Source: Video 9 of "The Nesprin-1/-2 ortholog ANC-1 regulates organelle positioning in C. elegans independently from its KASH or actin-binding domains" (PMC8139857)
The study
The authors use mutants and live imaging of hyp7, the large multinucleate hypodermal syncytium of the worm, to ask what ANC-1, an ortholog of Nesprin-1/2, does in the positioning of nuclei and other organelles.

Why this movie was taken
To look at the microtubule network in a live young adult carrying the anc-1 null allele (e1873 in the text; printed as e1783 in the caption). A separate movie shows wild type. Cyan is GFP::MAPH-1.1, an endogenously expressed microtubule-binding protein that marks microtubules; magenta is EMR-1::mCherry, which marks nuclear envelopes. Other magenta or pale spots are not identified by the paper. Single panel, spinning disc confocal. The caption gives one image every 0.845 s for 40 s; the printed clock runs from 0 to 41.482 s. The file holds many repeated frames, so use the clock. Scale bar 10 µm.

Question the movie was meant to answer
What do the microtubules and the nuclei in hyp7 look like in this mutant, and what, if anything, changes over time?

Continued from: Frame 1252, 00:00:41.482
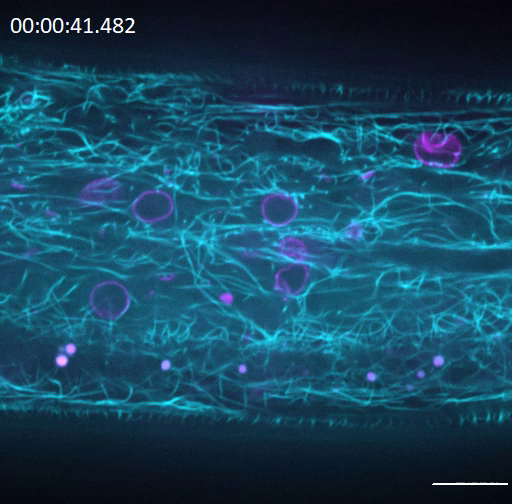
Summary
Hyp7 must keep many nuclei in place within one shared cytoplasm, and in the long-standing model ANC-1 helps by linking nuclei to actin. From 0 s this null mutant already has a dense MAPH-1.1 network of lengthwise bundles with curled filaments between them. EMR-1 outlines smooth round nuclei, a touching pair and an indented nucleus. Small opposed shifts of nuclei and pale bodies appeared near 12 and 30 s and had largely reversed by 13.5 and 32 s, while a lengthwise compression peaking near 19.5 s relaxed by 21 s. Microtubules near the nuclei moved with them, so slight elastic strain of the body explains these best.

Over the whole movie the body also lengthened by about 1%: microtubule stubs along one margin separated by about 0.5 µm over 50 µm. The indented nucleus ended about 0.2 µm along the body, and the oval and central round nuclei 0.15 to 0.2 µm the opposite way, as that stretch predicts. The tapered nucleus alone changed progressively, from about 16 s, and ended broader and shorter. The main bundles kept their courses as fine filaments came and went.

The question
The movie answers this partly. Without ANC-1, hyp7 still has an extensive microtubule network, clear at 0 s and still present at 41.5 s. Most nuclei look round, but the touching pair, the tapered nucleus and the indented nucleus are unevenly placed or misshapen. The main bundles and nuclei largely keep their arrangement, with net shifts of about 0.2 µm or less. EMR-1 dims by about a third, as expected from bleaching. Fine curls and rings change most, through bending, sliding, end dynamics or depth changes that one optical section cannot separate.

The study's 20 s wild-type movie also shows a dense network with curls and a ring, mostly round nuclei, and shifts of up to about 0.4 µm, so neither the network nor the stillness here is clearly a mutant feature. Another anc-1 clip from the study shows many nuclei packed in touching groups, several of them dented, in a bent body. These are single animals, and here the body hardly bends, so anchorage is untested.

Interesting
1. The indented and central nuclei moved about 0.4 µm apart, mostly between 9 and 32 s, but the stubs at the nearby body margins moved with the indented nucleus. I am fairly confident that it rode on stretching tissue rather than slipping. Imaging the same nuclei during imposed bending, in both genotypes, would test anchorage itself.

2. The tapered nucleus shifted its upper part about 0.4 to 0.5 µm (16 to 28 s) while its neighbour and nearby bundles stayed. It then gained a bulge on one side (30 s) and became broad and short (40 s), its inner area growing from about 10 to 12 µm² while the oval and central round nuclei kept their size. Filaments came to lie along its flank and tip. It may be deformed by them, or be rolling through the focal plane. I am confident of the change, not of the cause. Fast z-stacks and microtubule depolymerisation would test it.

3. Some curved microtubules change faster than growth allows. A loop about 3 µm across formed between 0.8 and 1.7 s and flattened near 8.5 s, whereas growing ends in resting adult epidermis advance about 0.26 µm per second (PMC7043892). Sliding or buckling is likely, though tilting into focus is possible. Rings beside or around small EMR-1-channel bodies lasted longer, including one near the body margin from 32 to 41 s. Because the wild-type movie has a ring too, rings need not reflect loss of ANC-1. Motor mutants and organelle markers would help.

